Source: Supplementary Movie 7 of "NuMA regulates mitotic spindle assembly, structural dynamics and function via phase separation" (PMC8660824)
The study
The authors study NuMA, a large protein associated with spindle microtubules, in dividing human cells. They examine how it is organised in mitosis and what it does for the mitotic spindle, using live imaging, protein depletion and purified protein.

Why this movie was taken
It is part of the work on the physical properties of NuMA foci in living cells. The cells are NuMA-mACF cells, a human HCT-116 line in which endogenous NuMA carries mClover (green; brighter means more NuMA). They were in mitosis and treated with nocodazole, which depolymerises microtubules. This is a single-panel, strongly magnified view of a small area, a few micrometres across; only the NuMA signal is shown, with no marker for DNA, microtubules or the cell outline. There are 9 frames, one every 40 s; the printed clock runs from 0 to about 5 min 20 s. Scale bar 1 µm.

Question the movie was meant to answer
How do NuMA foci behave over several minutes when microtubules are depolymerised, in position, shape, size, brightness and number?

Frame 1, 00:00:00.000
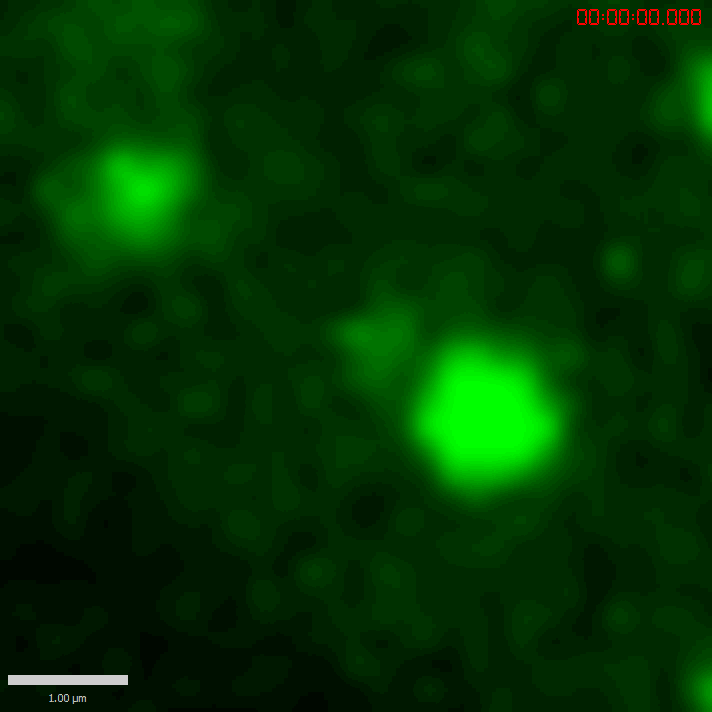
In mitosis NuMA leaves the nucleus and, in a normal spindle, is carried by dynein toward microtubule minus ends, where it gathers at the poles and helps hold microtubules together there. It is a long coiled-coil protein that self-associates and binds microtubules and dynein-dynactin. Nocodazole removes most of the microtubule tracks, so the experiment asks what NuMA does largely without them: whether its foci stay fixed like solid aggregates, disperse, or move, merge and relax like liquid droplets.

At the start, NuMA-mClover is already concentrated in discrete foci above a weak, uneven background that probably includes soluble cytoplasmic NuMA, so an intact spindle does not seem necessary to keep it clustered. The foci are unequal: one compact, roughly rounded body about 1.2 µm across holds far more NuMA than the others, a dimmer, irregular focus lies about 3.5 µm away, and a faint one sits about 1 µm from the large body's centre, nearly touching it. Parts of two more enter the field edges. Some dimness could mean a focus lies out of the focal plane. Residual microtubules or centrosomes could still anchor some foci, and a single frame cannot tell liquid from solid. The close pair is the place to watch for contact or exchange.

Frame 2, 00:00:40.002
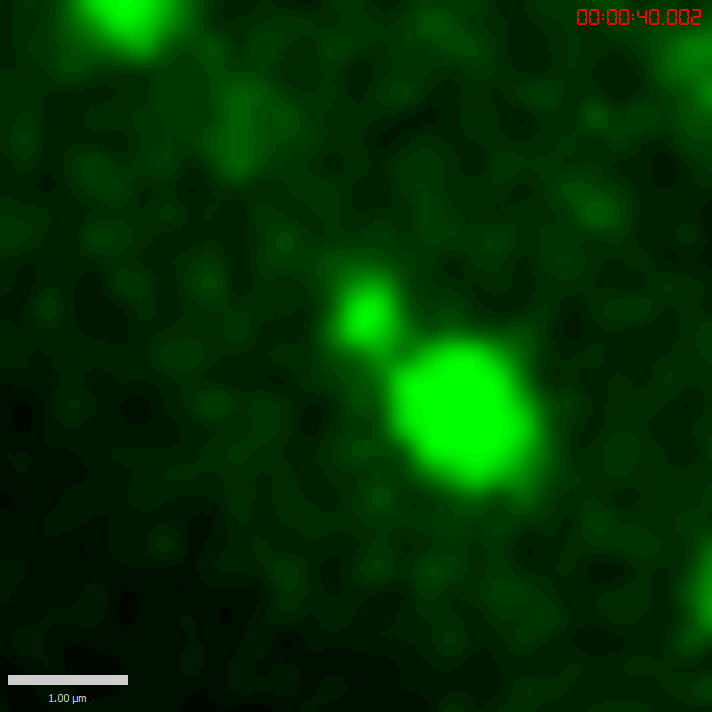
The NuMA foci are mobile and change shape even with most microtubule tracks removed. The large body has shifted only about 0.2 µm, but it has gone from roughly round to slightly elongated, its long axis pointing at its small neighbour. At that neighbour's place there is now a compact, much brighter focus about 0.5 µm wide, and between the two the NuMA signal falls only to about half that of the small focus. This could be first contact or a thin bridge, but blur from two close bright objects would account for most of it. Their centres are still about 1.1 µm apart, so they have not merged.

The small focus may have gathered NuMA and compacted, or simply moved into the focal plane. It may also be a different focus: the distant one has left its place, and at this frame interval it could have come here, about 2.2 µm, or gone to the nearby field edge, where a bright focus now lies about 1.4 µm from the old position. Either way the shifts are unequal, which argues against simple drift of the whole cell; they probably reflect diffusion or cytoplasmic motion, though transport on residual microtubules remains possible.

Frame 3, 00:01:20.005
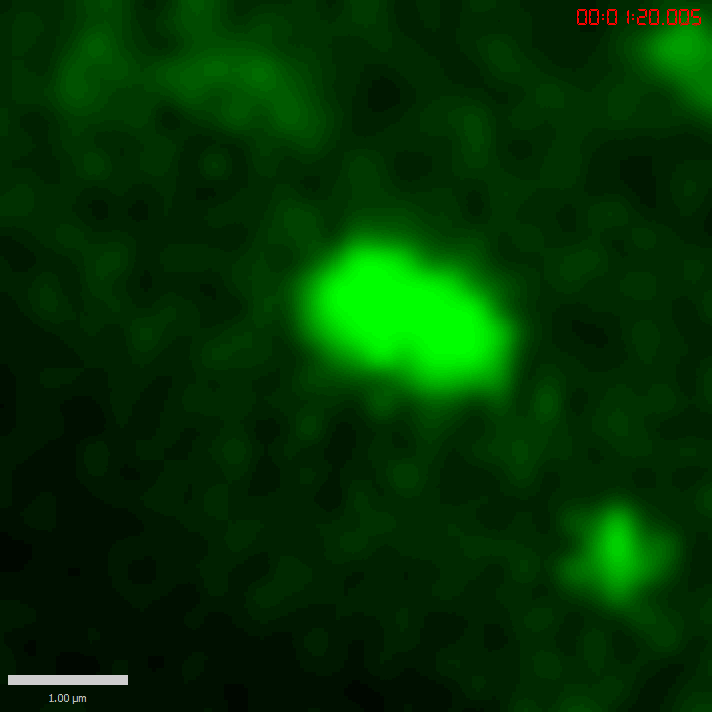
The two neighbouring NuMA foci have probably met and begun to fuse, despite the loss of most microtubules. Where a gap of about 0.3 to 0.4 µm separated them, there is now one continuous body about 1.8 µm long, still waisted, with two lobes roughly 0.6 to 0.7 µm apart. It lies where the small focus was, so the large body seems to have done most of the moving, up to about 0.9 µm. The joined body covers nearly the same area as the two foci did together, as expected if the pair has simply combined.

Self-association of NuMA could hold the touching surfaces together, and rounding would then show that material can flow. The waist means this has not finished, so sticking of two gel-like bodies, or overlap in depth, is still possible. The lobes are more equal than the original pair, and the slightly wider one lies on the small focus's side. NuMA may have redistributed, or the bodies may have changed places or tilted; display saturation hides their true content.

Another irregular focus has probably moved about 0.8 µm inward from the field edge, while a bright edge focus has gone, leaving only diffuse signal nearby.

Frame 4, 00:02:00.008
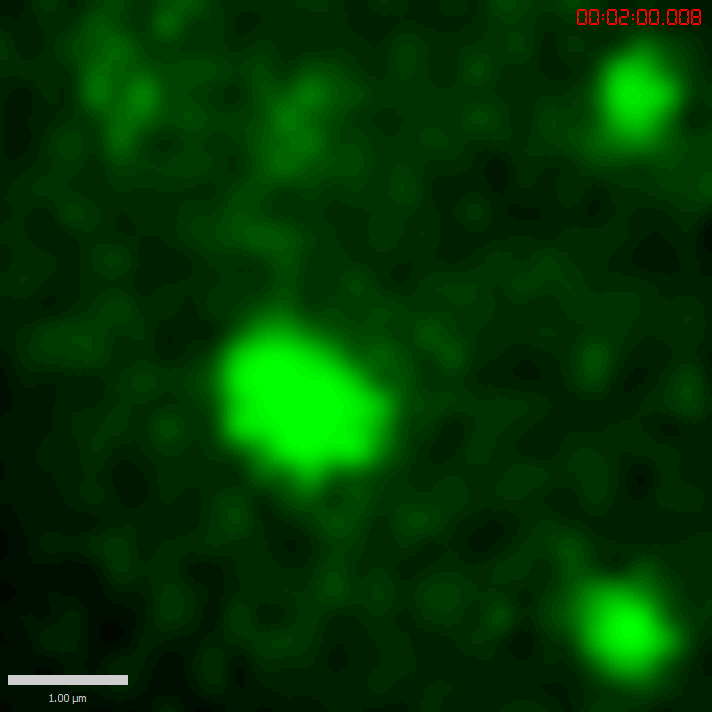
The two NuMA foci now behave as one body, which strengthens the case for fusion. The joined mass has travelled about 1.1 µm without separating, its waist has filled in, and it has shortened from about 1.8 to 1.5 µm. NuMA may have flowed into the neck as the touching surfaces minimised their area. However, the body has not widened in return and its projected area has dropped by about 15%, so some of the shortening is probably tilt in depth, which could also hide the lobes. The outline is still angular, with small projections, so any relaxation takes more than 40 s, as in a viscous or partly gel-like material.

The two smaller foci have become larger, rounder and brighter: the star-shaped one is now a filled body about 0.8 µm wide, and the one at the field edge has moved inward. Gathering NuMA or entering focus could explain either. All the foci shifted partly in the same direction, so cell or cytoplasmic drift contributes, but the fused body also moved about 0.6 µm farther from each of these two, showing independent motion.

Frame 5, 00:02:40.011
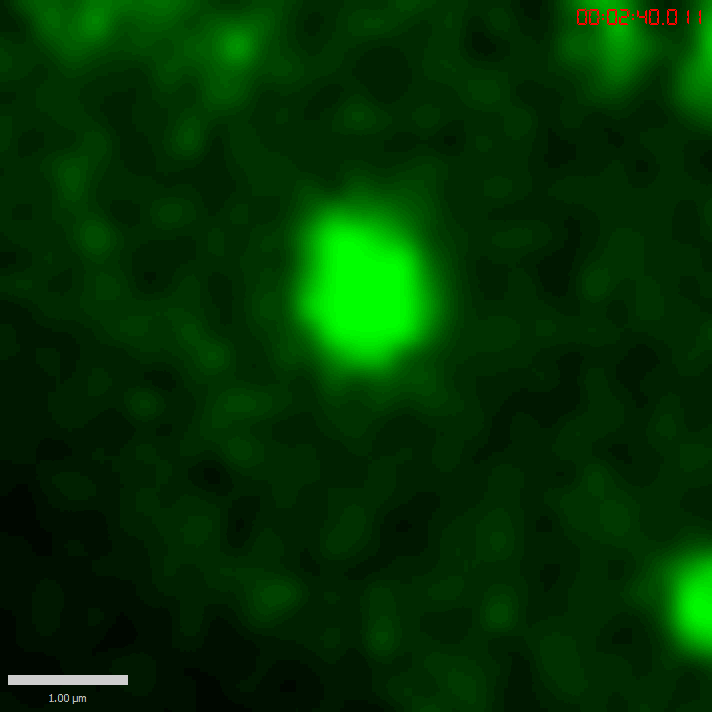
The fused NuMA body stays in one piece and looks simpler, but it has also turned, so its shape cannot be read as relaxation alone. Its long axis has swung by roughly 45° in the image plane since the last view, and a body that turns in the plane may tilt in depth too. The long axis has shortened from about 1.5 to 1.4 µm with its width still near 1.1 µm, and the projections on its surface have mostly smoothed out. That would fit NuMA rearranging while its self-association holds the body together, or the same body seen from another side. It has stayed whole while travelling another 1.1 µm or so, which makes chance overlap of two separate foci less likely. It remains slightly elongated 80 s after the waisted stage, so any relaxation is slow, suggesting a viscous or gel-like material. Its smaller outline could also reflect compaction or NuMA loss; saturation hides which.

The brighter small focus moved about 0.6 µm and now lies partly outside the field. Part of this shift is shared with the fused body, so drift contributes, yet the two are about 0.5 to 0.6 µm farther apart. The other small focus cannot be followed with confidence: two dimmer, elongated signals now lie near its old place, which could mean defocus, a new arrival or splitting.

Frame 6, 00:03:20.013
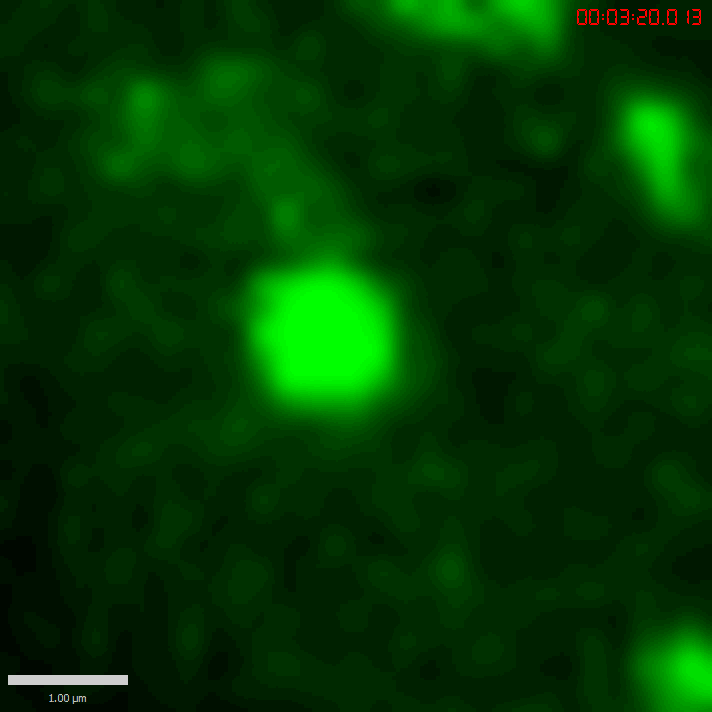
The fused NuMA body is now nearly equal-sided in outline, about 2 min after its waisted stage, because it has become wider and not because it has shortened. Its long axis has stayed near 1.4 µm while its width has grown from about 1.1 to 1.24 µm, and its projected area has risen by about a tenth. NuMA spreading within one soft body would give this, but so would a body turning to show a broader face or coming better into focus. The regained area argues against a lasting loss of NuMA or a lasting compaction. A slight shoulder persists, as expected if self-associated NuMA flows slowly.

The body moved about 0.5 µm and the focus at the far edge of the field about 0.6 µm, partly in the same direction, so cell or cytoplasmic drift probably explains some of this shift. A brighter, tapering focus about 1.1 µm long may be one of the two dim signals entering the field, or both joined; its identity is uncertain. Another irregular focus has appeared at the nearby edge. A faint NuMA band now reaches the fused body, which could be out-of-focus protein or NuMA on residual microtubules.

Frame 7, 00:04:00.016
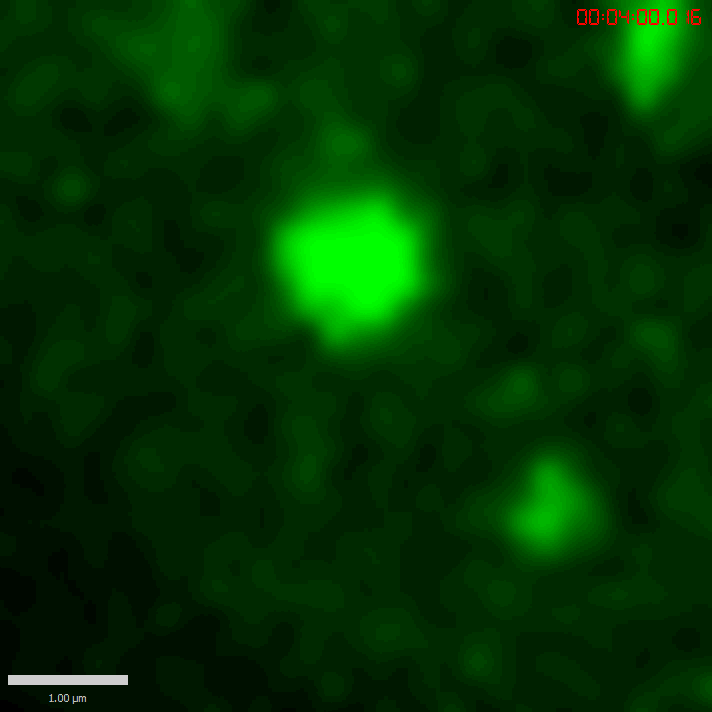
The fused NuMA body stays whole and nearly equal-sided, but its surface is not smoothing steadily into a sphere. It is still about 1.25 µm across, yet its outline is angular and a dimmer bump, roughly 0.2 µm high, projects from one side. The bump could be slow, gel-like deformation, a small NuMA cluster joining, or a rotating body showing another face; no separate cluster was seen arriving.

The body moved about 0.65 µm, and the tapering focus and faint NuMA band shifted in a similar direction, so cell or cytoplasmic drift probably explains most of this. The band's contact with the body has weakened, with no visible sign of material passing between them. The focus from the opposite edge, if it is the same one, moved about 1.8 µm, cutting its distance to the fused body from roughly 4.1 to 2.6 µm, so drift alone is not enough. It now looks dimmer and triangular, possibly through defocus.

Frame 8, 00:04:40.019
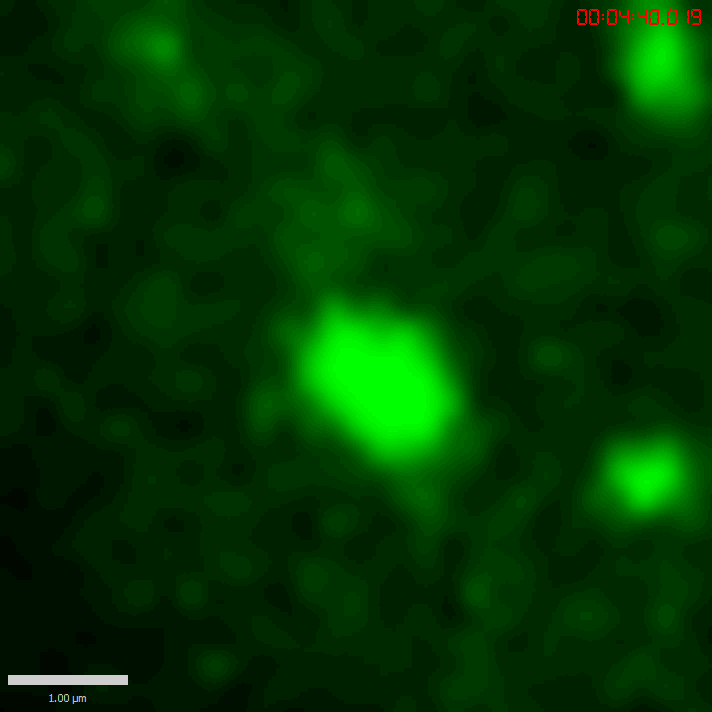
The fused NuMA body remains one piece but has lengthened again, so it is not simply relaxing toward a sphere. It is now about 1.5 µm long and 1.1 µm wide, and the earlier bump is no longer distinct. A soft, gel-like body could be stretched by cytoplasmic motion or by dynein on surviving microtubules, and faint NuMA extensions near both ends would fit pulling. Equally, a body that had stayed elongated may have rotated back into view: its size now is almost the same as at 2:00, before it looked rounder, so no net rounding need have happened in between.

The body moved about 1 µm, while the tapering focus shifted only about 0.15 µm and the smaller focus moved about 0.9 µm in a different direction, so shared drift cannot explain this interval. The smaller focus has become brighter and more compact, through refocusing or NuMA gathering, but stays separate, about 2.4 µm away. No new fusion is visible.

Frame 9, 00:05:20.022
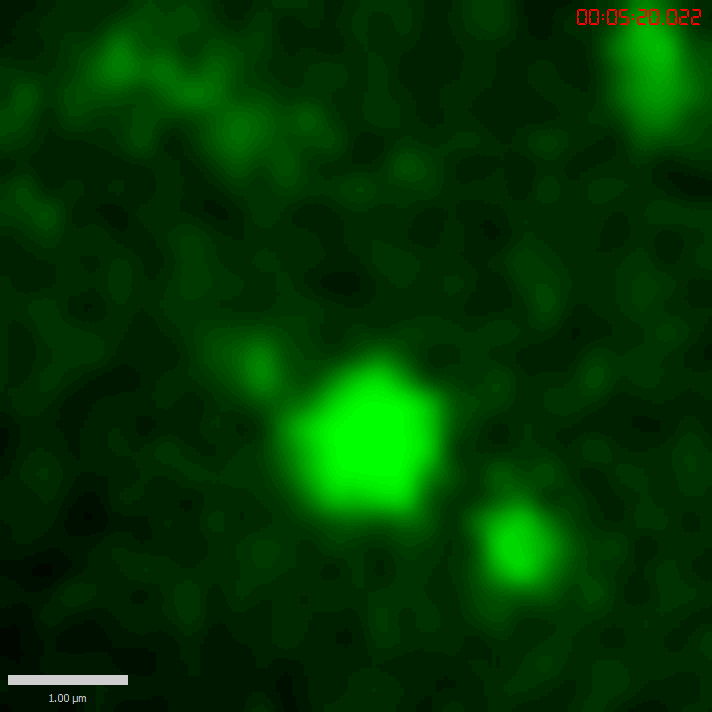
The fused NuMA body has changed shape again, from about 1.5 by 1.1 µm to an angular, nearly equal-sided form about 1.3 µm across. The faint extensions at its ends have gone, so any pulling on it was not sustained. A soft body recoiling or a stiff, uneven body turning in depth would both fit, and the corners show that it has not become a smooth droplet. A faint, small NuMA focus has become distinct close beside it, about 1.1 µm from its centre, much as at the start. It may have budded off, arrived or come into focus; only vague signal lay at that side before.

The smaller focus on the opposite side moved about 1.2 µm while the body moved only 0.5 µm, cutting their separation from 2.4 to 1.5 µm. A dark gap of about 0.4 µm remains, so this is approach without fusion. The tapering focus stayed almost still and dimmed, probably by defocus, which again argues against shared drift.

Over the whole movie, NuMA foci remained concentrated and mobile without most microtubules, and one pair probably fused and stayed joined for 4 min. That supports cohesive assemblies. Slow, gel-like deformation is likely but not separable from rotation, and liquid behaviour is not proved. Nor is independence from microtubules: in HeLa cells the foci were reported to be absent when a higher nocodazole dose removed microtubules fully (PMC12669695).

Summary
In a normal mitosis, dynein carries NuMA toward microtubule minus ends, where it gathers at the spindle poles. Here nocodazole has removed most microtubules, yet NuMA stays concentrated in discrete, unequal foci, probably held together by self-association. At 0:00 the main body is about 1.2 µm across, with a faint neighbour about 1 µm away. By 0:40 a compact, brighter focus lies there, perhaps a different one, and at 1:20 one waisted body about 1.8 µm long replaces the pair, probably through fusion, covering about the area of both. The waist fills by 2:00, when the body is about 1.5 µm long. At 2:40 it is 1.4 µm long and has turned by roughly 45°; by 3:20 it is nearly equal-sided because it has widened. It does not settle into a sphere: a bump appears at 4:00, it is about 1.5 µm long again at 4:40, and it is angular, about 1.3 µm, at 5:20. Smaller foci move in and out of view. One approaches to about 1.5 µm by 5:20 but stays separate. Shared drift explains only part of the motion.

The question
The movie answers it partly. NuMA foci persist but move, often by 0.5 to 1 µm per 40 s interval and sometimes more. Number falls locally when two probably become one (0:40 to 1:20), and the product stays whole until 5:20, when a faint small focus becomes distinct beside it. Its waist is lost (1:20 to 2:00), but afterwards it alternates between longer and nearly equal-sided outlines. The foci therefore look cohesive and perhaps soft, not like freely flowing droplets. A rotating, stiff body is not excluded, and the turn by 2:40 shows that it does rotate. Total focus number is unknown because foci cross the field edges and probably the focal plane. Small foci vary in brightness, but saturation hides changes in the large body, so NuMA gain or loss cannot be judged.

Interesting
The fused body stays angular for minutes after contact. This could mean a gel-like interior, uneven pulling, or rotation; I am moderately confident in the shape, less in the cause. In the study's companion movie of the same treatment, a large focus stretches into a waisted body before a small focus lies apart from it, so a waist alone does not show which way the process runs. Fast three-dimensional imaging with unsaturated exposure, plus photobleaching half of a focus, would test internal mixing.

How far these foci depend on microtubules is open. In HeLa cells 100 ng/ml nocodazole was reported to leave microtubules, and NuMA foci did not form at doses above 1.5 µM (PMC12669695). In this study's nocodazole movie with a tubulin probe, NuMA foci first appear without raised tubulin signal, but tubulin collects at them over the next 16 min or so. Residual microtubules with dynein could thus bring foci together: the first pair joins by 1:20, and another closes from about 4.1 µm (3:20) to 1.5 µm (5:20), if it is the same focus. Chance encounters would also do this; confidence in directed motion is low. Tracking many foci with labelled tubulin, at several nocodazole doses and with dynein inhibition, would separate these.

A dim, irregular NuMA band persists on one side of the field, changing shape without becoming a compact focus. It may be NuMA on surviving microtubules, at the cortex, or out of focus; its identity is a guess. Tubulin, membrane and DNA markers would place it.

